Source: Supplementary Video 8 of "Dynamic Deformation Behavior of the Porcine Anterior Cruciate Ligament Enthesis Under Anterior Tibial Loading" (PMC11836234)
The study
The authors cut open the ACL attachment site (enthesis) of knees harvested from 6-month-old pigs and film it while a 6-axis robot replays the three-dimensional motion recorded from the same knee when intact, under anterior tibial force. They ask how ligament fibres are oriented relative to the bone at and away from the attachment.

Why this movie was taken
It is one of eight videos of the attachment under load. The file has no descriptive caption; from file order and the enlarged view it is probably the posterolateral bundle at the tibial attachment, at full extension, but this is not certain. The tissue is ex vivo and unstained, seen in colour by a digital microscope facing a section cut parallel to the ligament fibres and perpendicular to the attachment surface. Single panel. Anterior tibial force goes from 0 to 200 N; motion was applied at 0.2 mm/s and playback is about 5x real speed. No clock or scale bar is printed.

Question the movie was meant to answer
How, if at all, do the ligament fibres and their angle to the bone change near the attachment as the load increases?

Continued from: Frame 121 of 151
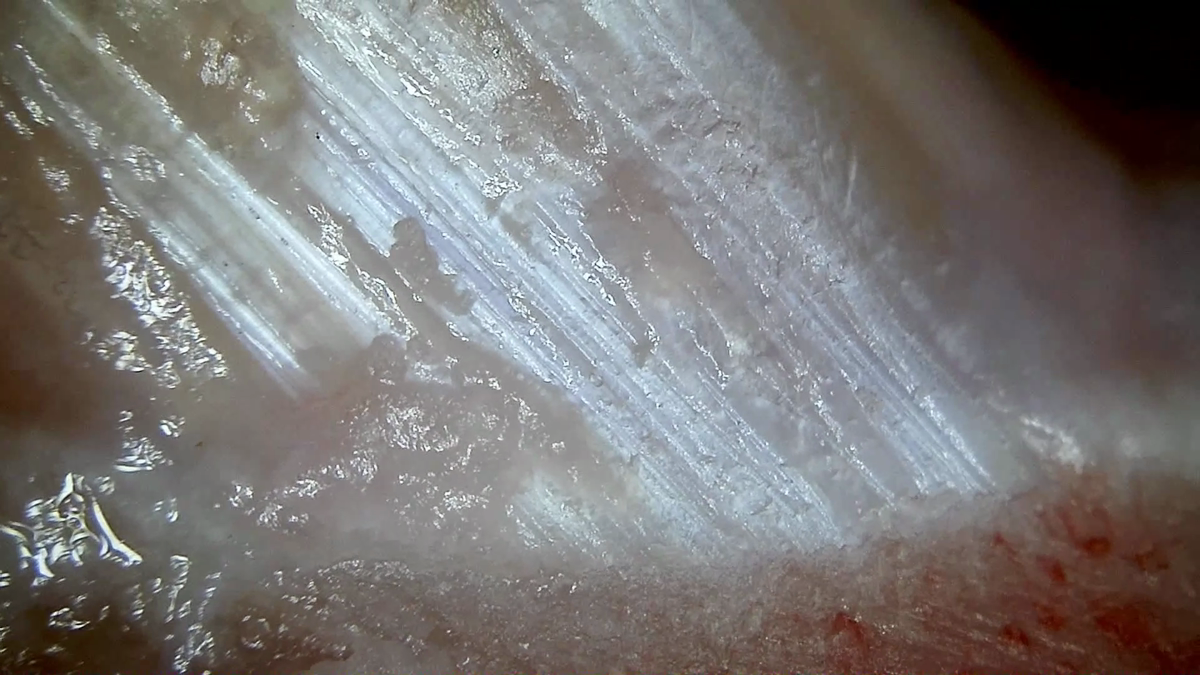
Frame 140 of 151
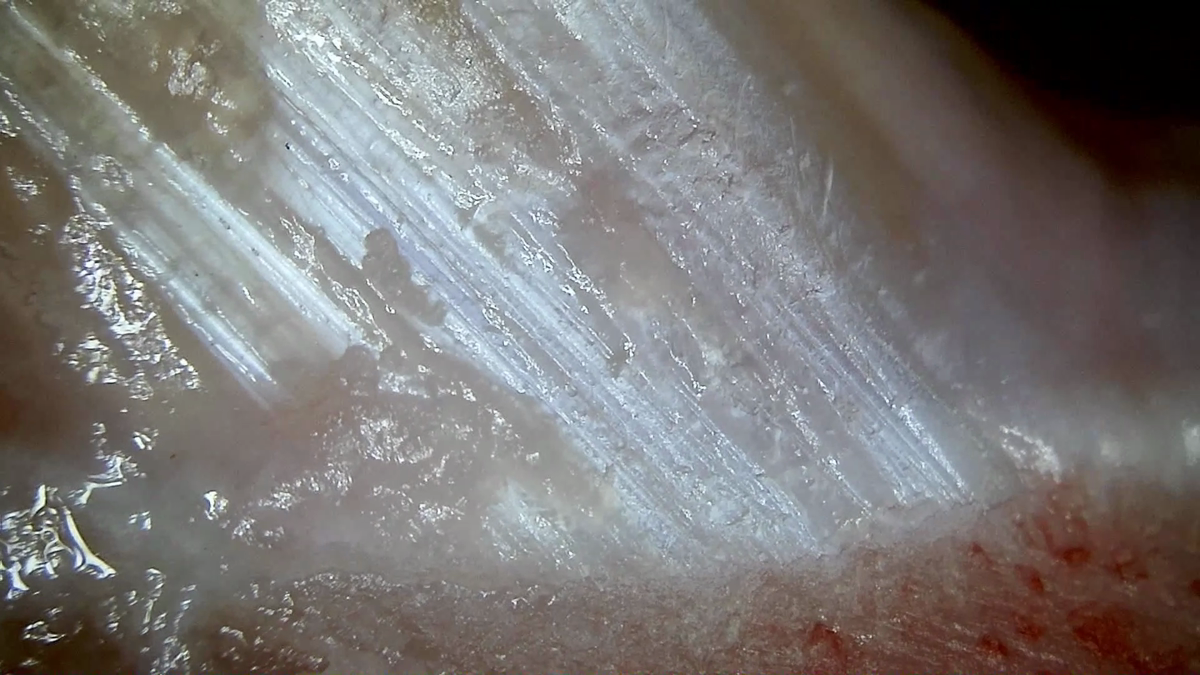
The attachment keeps deforming gradually: fascicles and bone travel together at a steady pace, and a small lean adds to that shared motion. The marrow spaces cover roughly four-fifths of the tag's sideways path, fibre ends go slightly farther, and the uppermost central fibres farthest. Vertical travel is similar across the section, so this is not simply the whole specimen turning; it looks more like slight shear parallel to the bone. Shear of this size turns the oblique fibres by about a third to half a degree and would lengthen them by under a percent, so rotation and stretch would be coupled, but that stretch remains within reading error.

Fibre ends stay beside their marrow spaces, and the fibres just above the interface turn about as much as those farther up, so restricted turning at the bone is not supported here. The neighbouring fascicle keeps its bands and leans by a similar small amount, its upper part going farther than its visible end. No snap, slip or pull-out appears this late in loading, consistent with an intact anchorage.

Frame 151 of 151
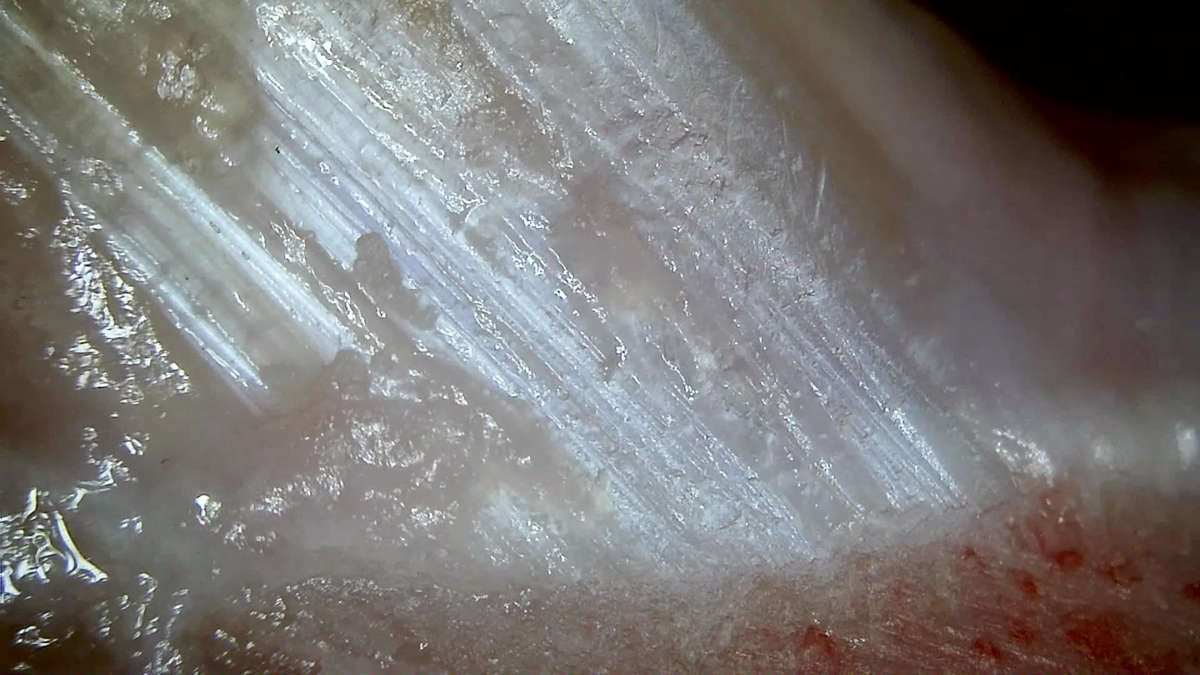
The attachment reaches the end of the recorded loading with its fascicles still anchored and only a last, slight lean. The tag and fibre tips keep drifting sideways and a little toward the bone, then nearly stop over the final five or six frames, probably because the robot is nearing the end of its replayed path. About four-fifths of this small travel is shared by the marrow spaces. What remains fits a rotation of only about 0.1 to 0.3 degrees, with no stretch that can be trusted.

Fibre ends stay beside their marrow spaces, and nothing recoils or slips at what is presumably peak force. Over the movie, the central fibres lean over by about five degrees relative to the bone. Those just above the interface have turned about as much as those farther away, within error. The slightly steeper last stretch before the bone was present at the start and does not sharpen, so the movie does not show stiffer fibrocartilage holding the fibres back at this scale. The neighbouring fascicle's banding still says little about crimp in loaded fibres.

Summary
The ligament passes tension through collagen fascicles into bone across a stiff, graded insertion, probably fibrocartilage. At frame 1 the fascicles were already fairly straight and oblique, meeting bone at about 50–60°. They first leaned over their anchored ends while the bone barely moved; by frame 47 they had done about half of their total lean, and the bone had begun to shift, by about a third of the ligament's travel. From about frame 48 to 140 ligament and bone travelled together, the bone making roughly four-fifths of the motion, while the lean continued at a falling rate. Motion nearly stopped after about frame 145.

First and last frames together show the central fascicles turned by about 5–6°, of which up to 1° is turning of the whole specimen. Landmarks along them also separated by a few percent after allowing for about 2.5% growth of the bone's image, but this stretch remains uncertain because the landmarks are surface features and the tissue also moves out of plane. No tear, pull-out or recoil was visible. The knee was ex vivo, so this was passive matrix mechanics.

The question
Partly answered. As load presumably rose, the fibres became more oblique to the bone by about 5°, with their ends still anchored; comparing frames 1, 47, 102 and 151 shows this best. Central fibres just above the interface turned about as much as those farther away, within a scatter of one to two degrees. No smaller rotation near the bone was found, so any bending must be confined to a strip too thin or too poorly textured to read here. Force is not displayed, out-of-plane motion is unmeasured, and single fibres cannot be traced through the tidemark, so local strain and the exact bending site remain unresolved.

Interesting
First, the lean is front-loaded. It was fastest at frames 20–39 and slowed to about a quarter of that rate by frames 84–140, just as the bone took up most of the travel. A ligament that tautens and then pulls on a slightly compliant mount would do this, much as ligaments pass from a compliant toe region to a stiffer one (PMC7761198); a change in the prescribed path could do it too. In another attachment video from the study the bone also stays almost still for the first third and then moves. Confidence is moderate for the timing, low for the cause. Synchronised force and markers fixed in the bone would test it.

Second, the neighbouring fascicle, whose visible end stops short of bone, also leans by about 5–6° (frames 1–151). Interfascicular matrix may be dragging it along, or it may continue, loaded, beneath the soft mound. Its coarse bands keep their places along it through most of the motion, and fine beading on its edge smooths early but returns later, so neither shows crimp being pulled out. Confidence is moderate for the turning, low for the cause. Cutting or softening its lateral connections and repeating the motion would test the drag; polarised light under load would test the crimp.

Third, apparent lengthening grows with distance from bone, from about 2% near the insertion to about 7% in the upper fascicles. That would fit a stiffer insertion stretching less, but tissue on the far side sharpens into focus as it moves, and upper tissue tilting toward the lens would look the same. Confidence is low. Stereo imaging with applied markers would separate stretch from tilt.

